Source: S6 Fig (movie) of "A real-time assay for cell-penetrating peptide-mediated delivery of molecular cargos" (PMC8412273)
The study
The authors grow baby hamster kidney (BHK) cells in a flow channel on a confocal microscope, pump in a fluorescent cargo protein with or without a cell-penetrating adaptor (TAT fused to naked mole rat calmodulin), and film from the start of exposure.

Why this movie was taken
It is a control in which labelled cargo (CBS-MBP, a maltose binding protein with a calmodulin binding site; 400 nM in the matching figure) is given without the adaptor. The control comes as two movie parts; this is probably part 1, but that is not stated. Nuclei are stained with NucBlue (blue); red is presumably the dye-labelled cargo (the matching still figure shows it in yellow). Single field, 40X objective, one optical plane at mid-cell depth, 37°C. In the protocol, imaging starts as protein flows in, flow stops after 1 min, imaging continues for 40 min, then a wash is filmed for 10–15 min. Frame interval and scale are not given.

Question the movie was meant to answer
Where is the labelled cargo seen over time, relative to the cells, when no adaptor is present?

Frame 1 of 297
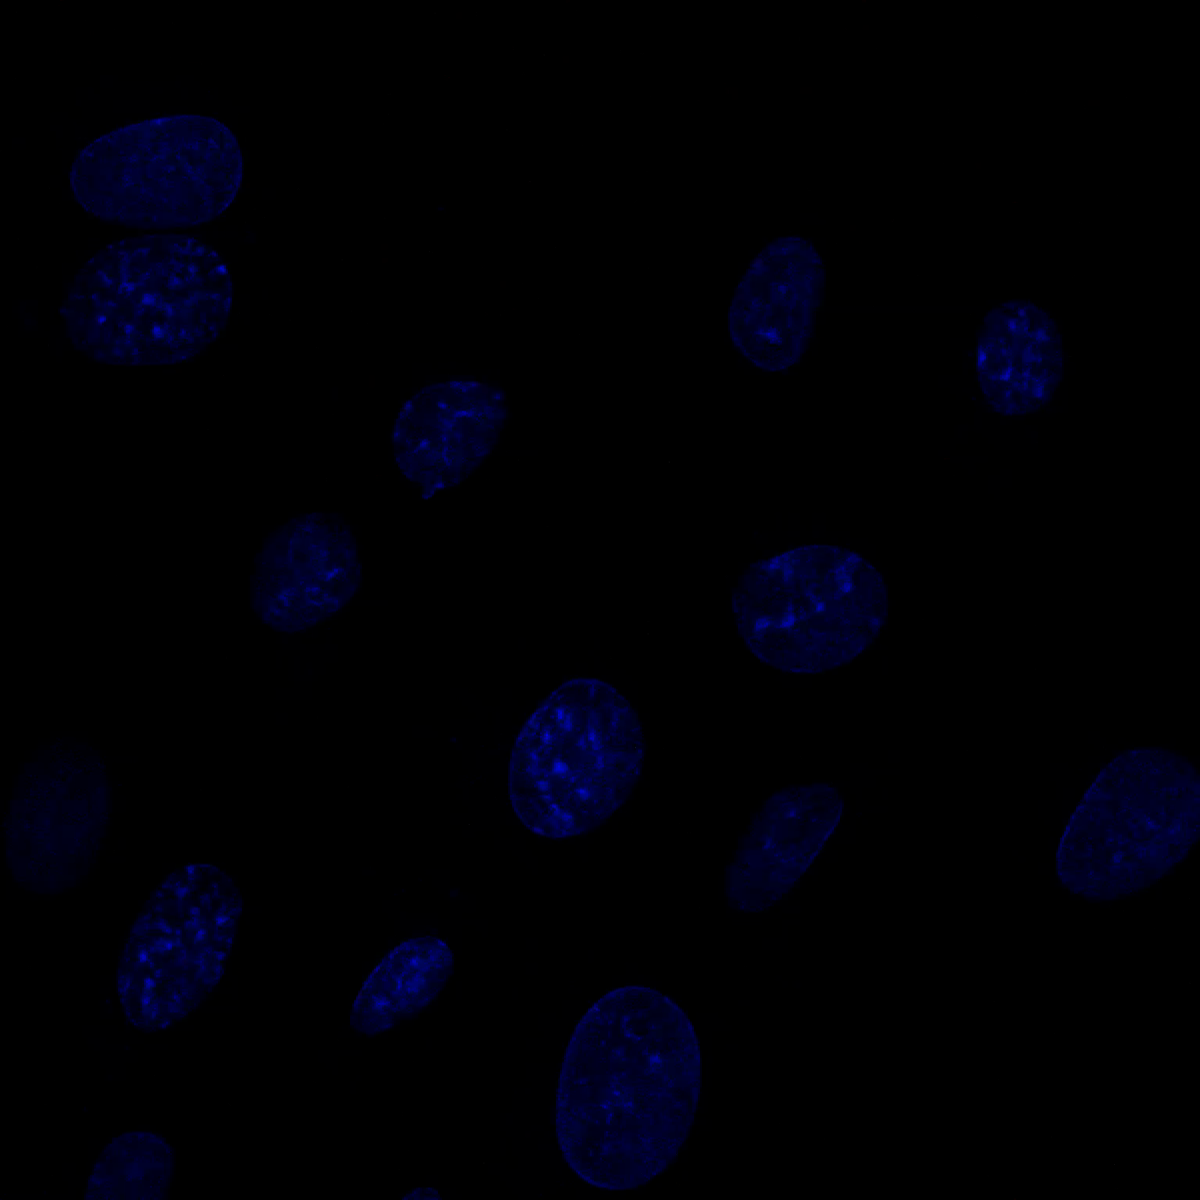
These are living BHK cells, adherent hamster kidney fibroblasts, and the question is whether their plasma membrane keeps out a protein that has no means of crossing it. A folded protein such as CBS-MBP is too large and too polar to diffuse through a lipid bilayer. Without the TAT-calmodulin adaptor, which would bind the cargo's calmodulin site and bring it to the cell surface, the expected routes in are slow: mainly fluid-phase endocytosis, which leaves cargo inside vesicles, or leakage through a damaged membrane. Cargo in the medium should therefore fill the space around the cells and outline their bodies as unlabelled gaps. In related work, a similar MBP cargo alone showed little tendency to enter BHK cells [PMC9720253].

At the start, no cargo signal is detectable inside or outside the cells, so the protein has probably not yet reached this field. Only NucBlue-stained DNA is visible, in about fifteen nuclei; the dark area between them includes unstained cytoplasm as well as medium, so cell borders cannot yet be drawn. The nuclei are mostly smooth-edged ovals with bright foci of compact chromatin, although one left of centre carries a small stained point. None shows condensed mitotic chromosomes or the fragmentation of apoptosis, so the cells appear to be in interphase. Fainter nuclei may lie partly outside the optical plane or hold less dye.

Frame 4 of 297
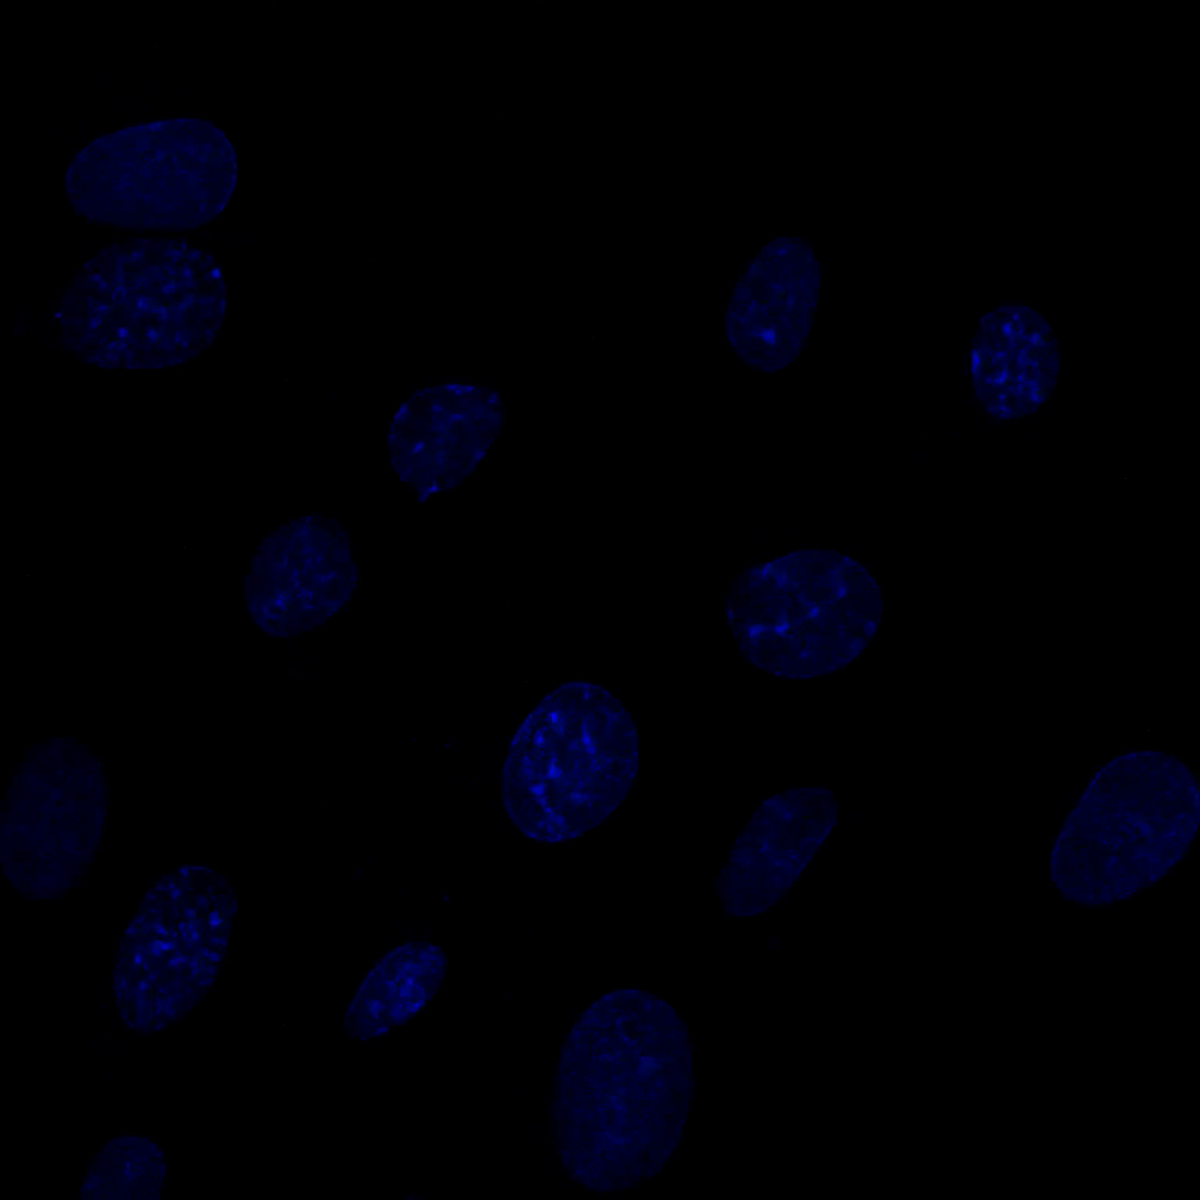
The cells have not yet met a detectable amount of cargo: no CBS-MBP signal appears in the medium, at cell edges or inside cells, so these frames still serve as the pre-exposure baseline and do not yet test the membrane barrier. If cargo were already present at the expected concentration, the spaces between cells should have brightened before any cell interior did.

The nuclei keep their smooth outlines and their individual patterns of compact chromatin, with no swelling, shrinkage or condensation to suggest that the cells are under stress. They all shift slightly together, which means the field moved and not that the cells migrated. Some foci and nuclear rims soften while others sharpen, most likely because the optical plane now cuts the nuclei at a slightly different height, so this should not be read as chromatin remodelling.

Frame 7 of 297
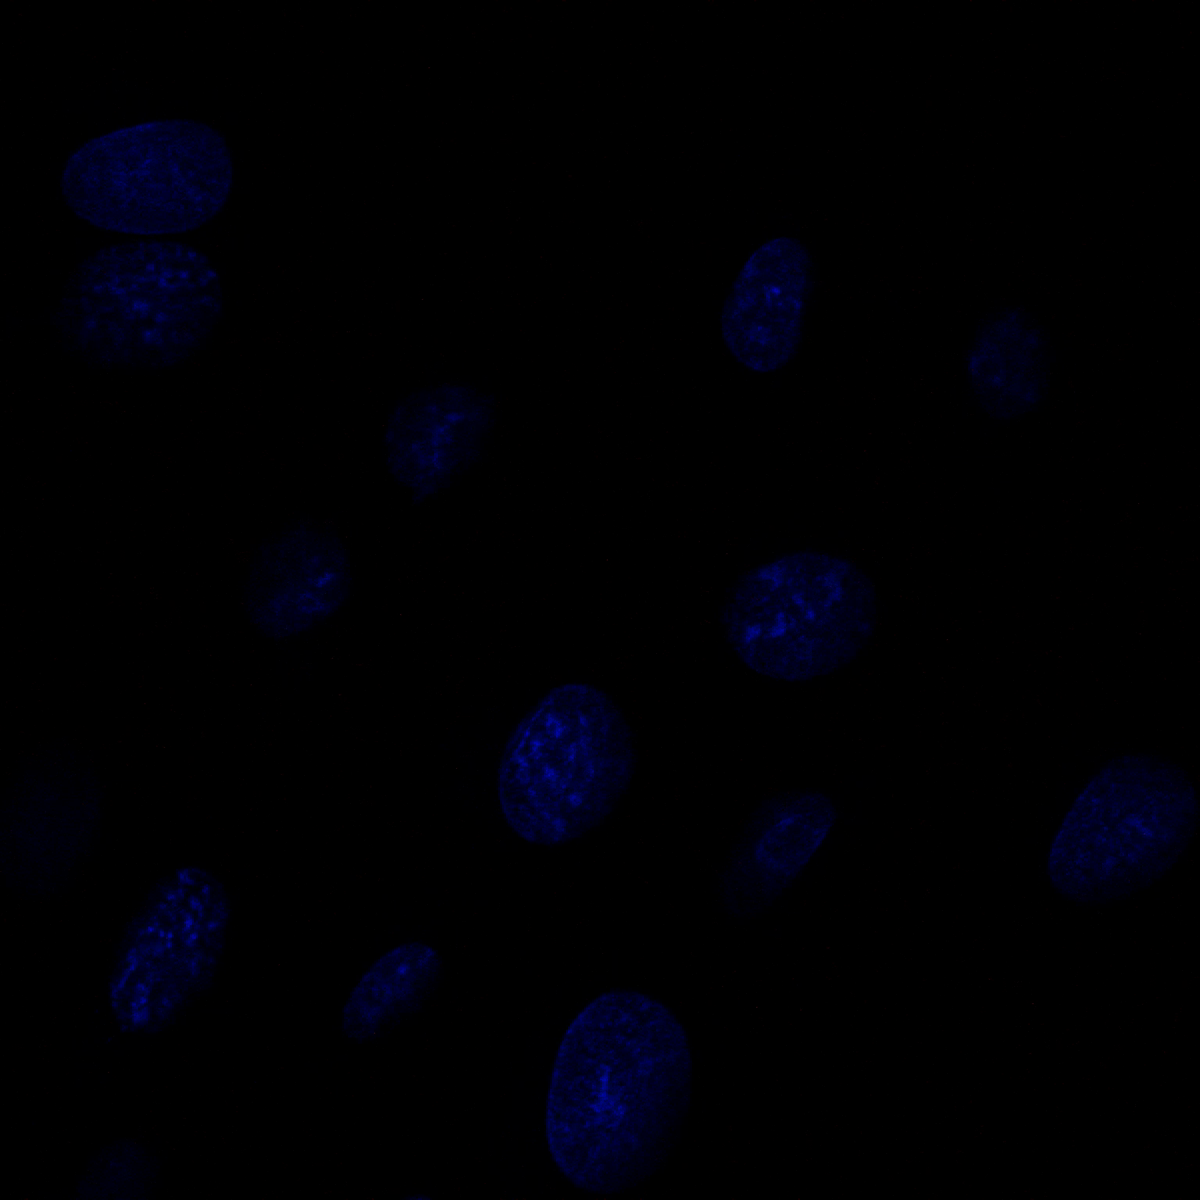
The cells reach the end of their baseline: CBS-MBP is not yet visible around or inside them, although a trace of diffuse signal starts to rise across the field in the last frame or two. It is about as weak over the cells as between them, so the membrane barrier remains untested.

Several nuclei dim sharply while neighbours keep their brightness, but they dimmed and recovered once already within this interval. DNA content and bound NucBlue would not fall and return that way, so the optical plane is probably moving up and down through the cells. The unequal fading suggests that the nuclei differ in height or thickness, with the plane passing near the top or bottom of those that nearly vanish and still cutting through the body of the others.

The new section also exposes different chromatin: one slender nucleus shows a stained ring around a darker core, probably compact DNA bordering a DNA-poor nucleolus, and the large nucleus nearby shows a central streak, perhaps chromatin along a fold of the nuclear envelope. These are different levels of the same nuclei, with no sign of condensation or damage.

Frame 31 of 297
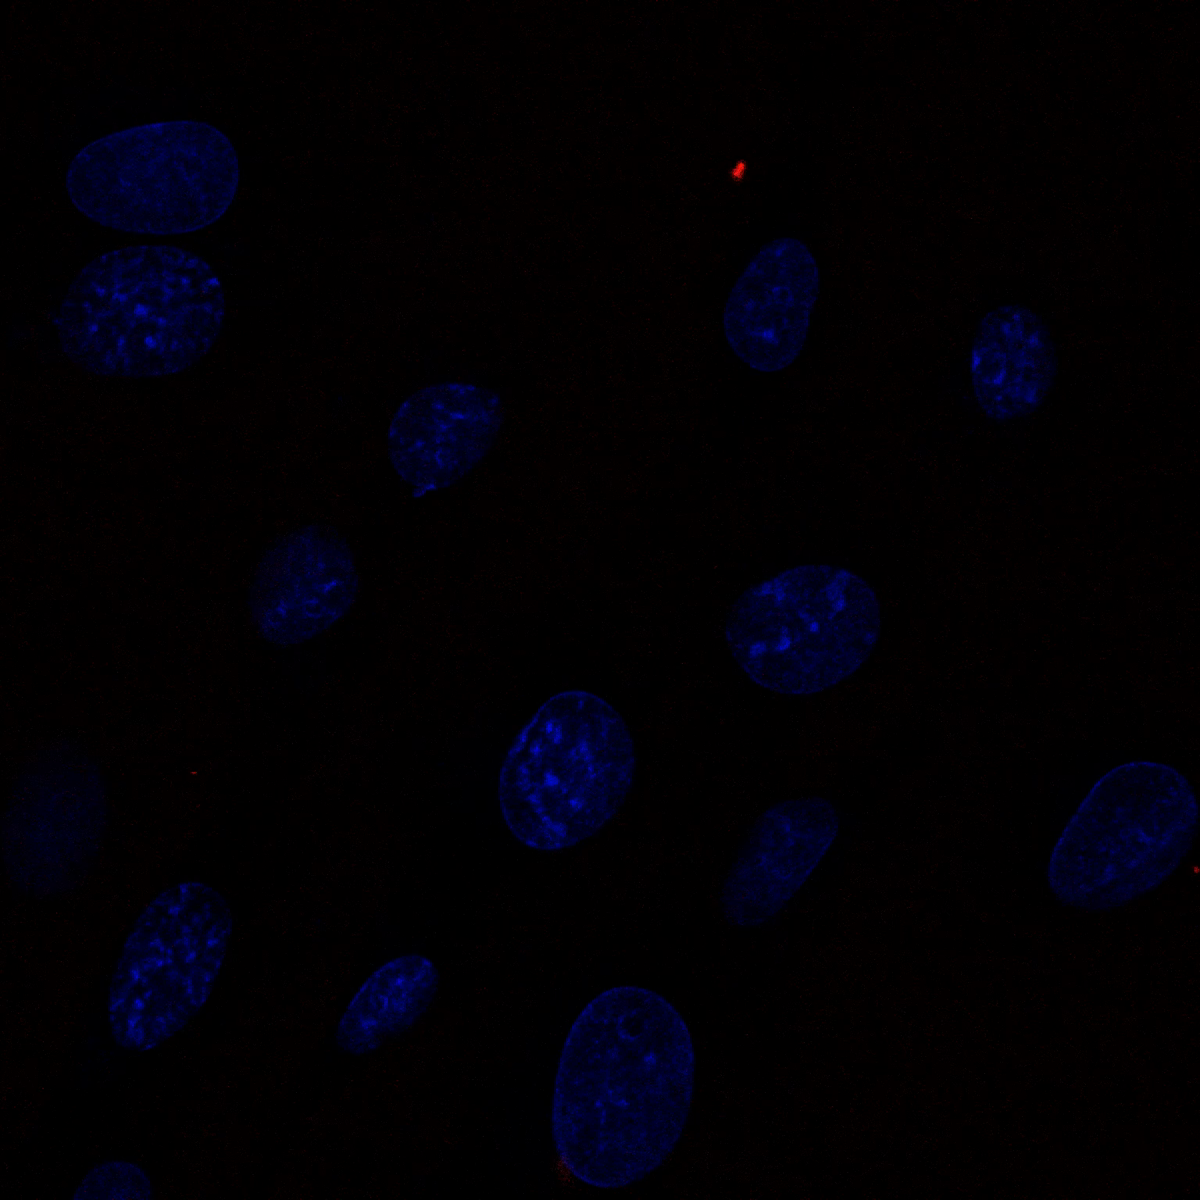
The BHK cells now meet dissolved CBS-MBP, and their membranes visibly keep it out. A diffuse cargo signal rises in the medium from about frame 7 and levels off between frames 22 and 28, as protein flowing into the channel would. It is very faint, but the cell bodies stand out in it as dark, often spindle-shaped gaps around the nuclei from about frame 14. By now the thickest cytoplasm carries only about a fifth to a quarter of the medium's signal. Blur from medium above and below the cells may explain that remainder, and also the intermediate signal over what are probably thinner cell parts.

Bright specks appear too, from frame 12, in separate places, then vanish and are replaced elsewhere. This fits aggregates of labelled protein drifting through the optical plane better than endosomes, which would stay with a cell. A faint patch slides up to the large lower nucleus, briefly overlies its margin and now lies at its edge; it needs to persist to count as surface-bound or internalised cargo. No nucleus fills with cargo.

The dimmed nuclei have regained their brightness and rims, supporting the earlier focus explanation, and none looks damaged.

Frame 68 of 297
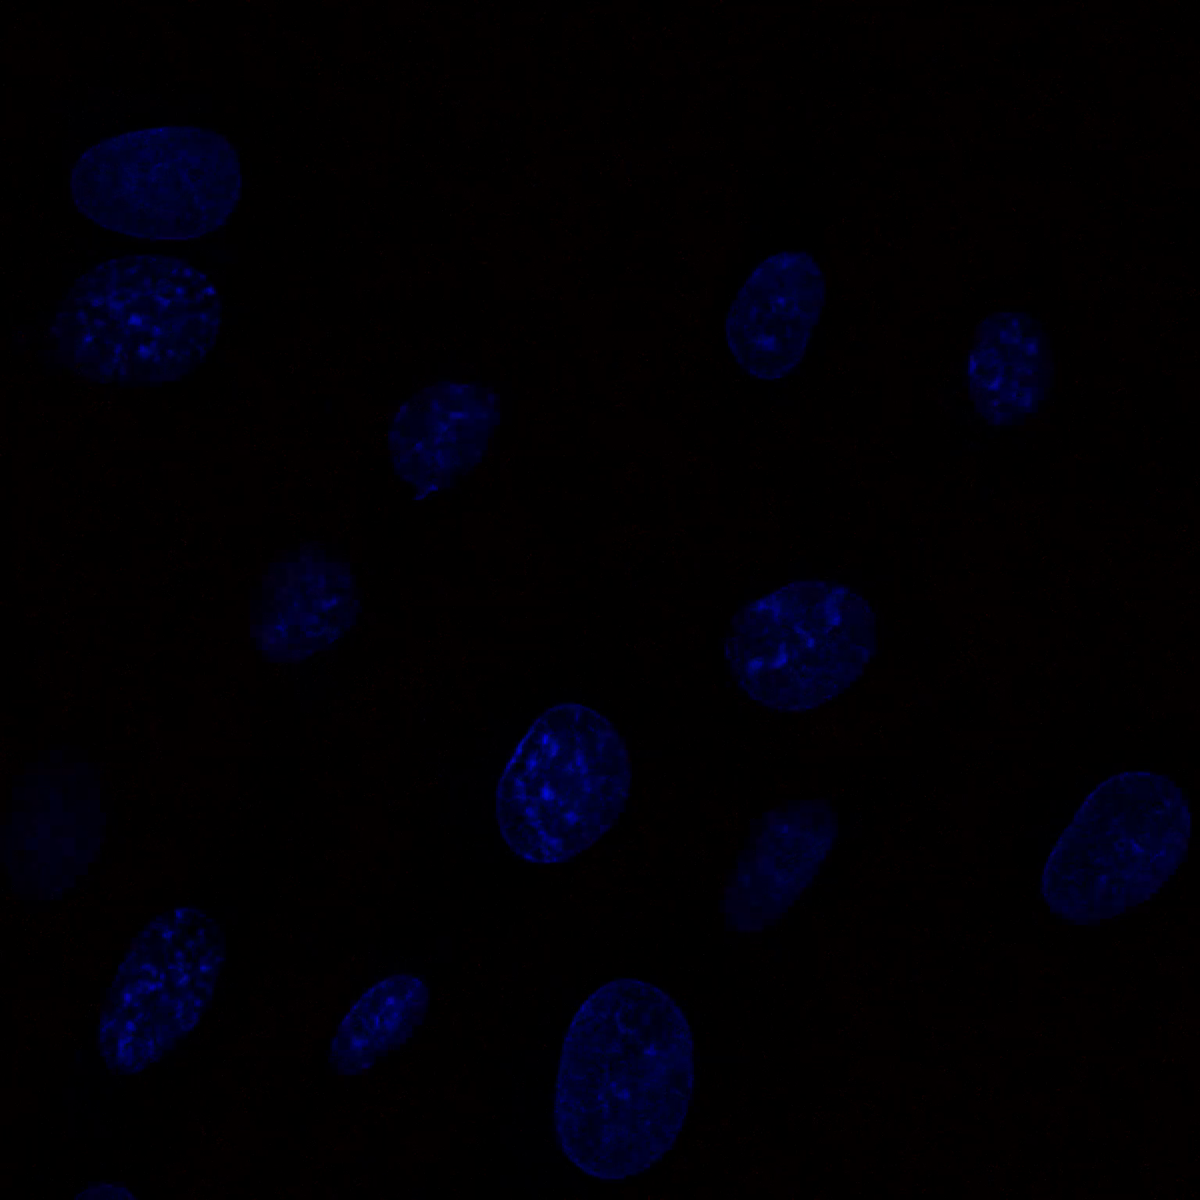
The BHK cells continue to exclude dissolved CBS-MBP. The faint diffuse cargo stays in the medium at a nearly steady level, while the thick cell bodies remain dark gaps with about a fifth of that signal and do not fill in. A leaky membrane should have let the gaps close over this time, so the cells appear intact to the protein; endocytosis too slow to detect remains possible.

Bright specks keep appearing at unrelated places and then disappear, including one briefly over the uppermost nucleus, and none remains now. That favours labelled aggregates passing through the optical plane over endosomes accumulating in particular cells. The patch beside the large lower nucleus does not persist either: cargo slides along that margin, is briefly seen as a bright elongated clump around frames 39 to 41, and is gone, so it gives no support for stable surface binding or uptake.

The nuclei now shift by different amounts: the large lower nucleus moves slightly opposite to its smaller neighbour. This fits slow crawling or cytoskeletal repositioning of nuclei in living fibroblasts, beyond any drift of the field. Their outlines and chromatin foci persist, with no condensation or fragmentation.

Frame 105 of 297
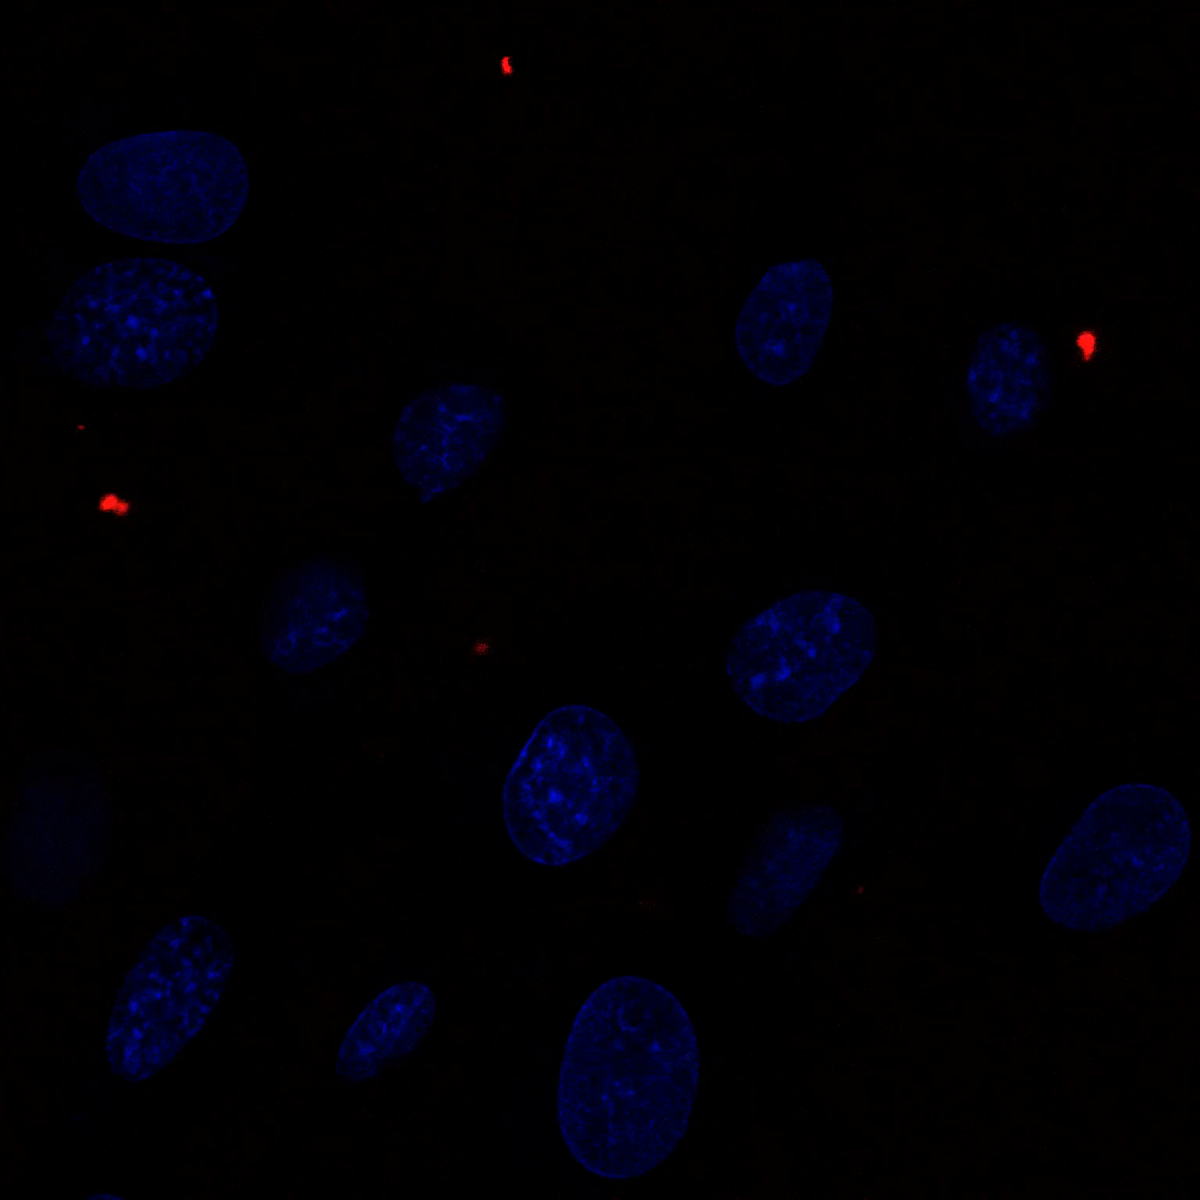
The BHK cells still take up no detectable CBS-MBP, in dissolved or clumped form. The faint dissolved cargo keeps outlining them as dark gaps, with the thick cell bodies at about a fifth of the medium's signal, no higher than before.

More and larger clumps of labelled material, presumably aggregated cargo, now reach the optical plane. Groups appear below the rightmost large nucleus and then leave, and others follow elsewhere. One bright clump probably enters from beyond the small rightmost nucleus and moves toward it while that nucleus barely shifts; another, near the centre, fades as it shifts. This mobility argues against stable attachment. The brightest clumps are irregular, some two-lobed, and roughly a tenth to a sixth of a nuclear length, larger than typical endosomes. From about this time few clumps fall within the darkest cell bodies and most lie in the brighter space between them, so they are probably suspended in medium; brief contact with a thin cell edge cannot be excluded. No nucleus gains cargo, and all remain intact.

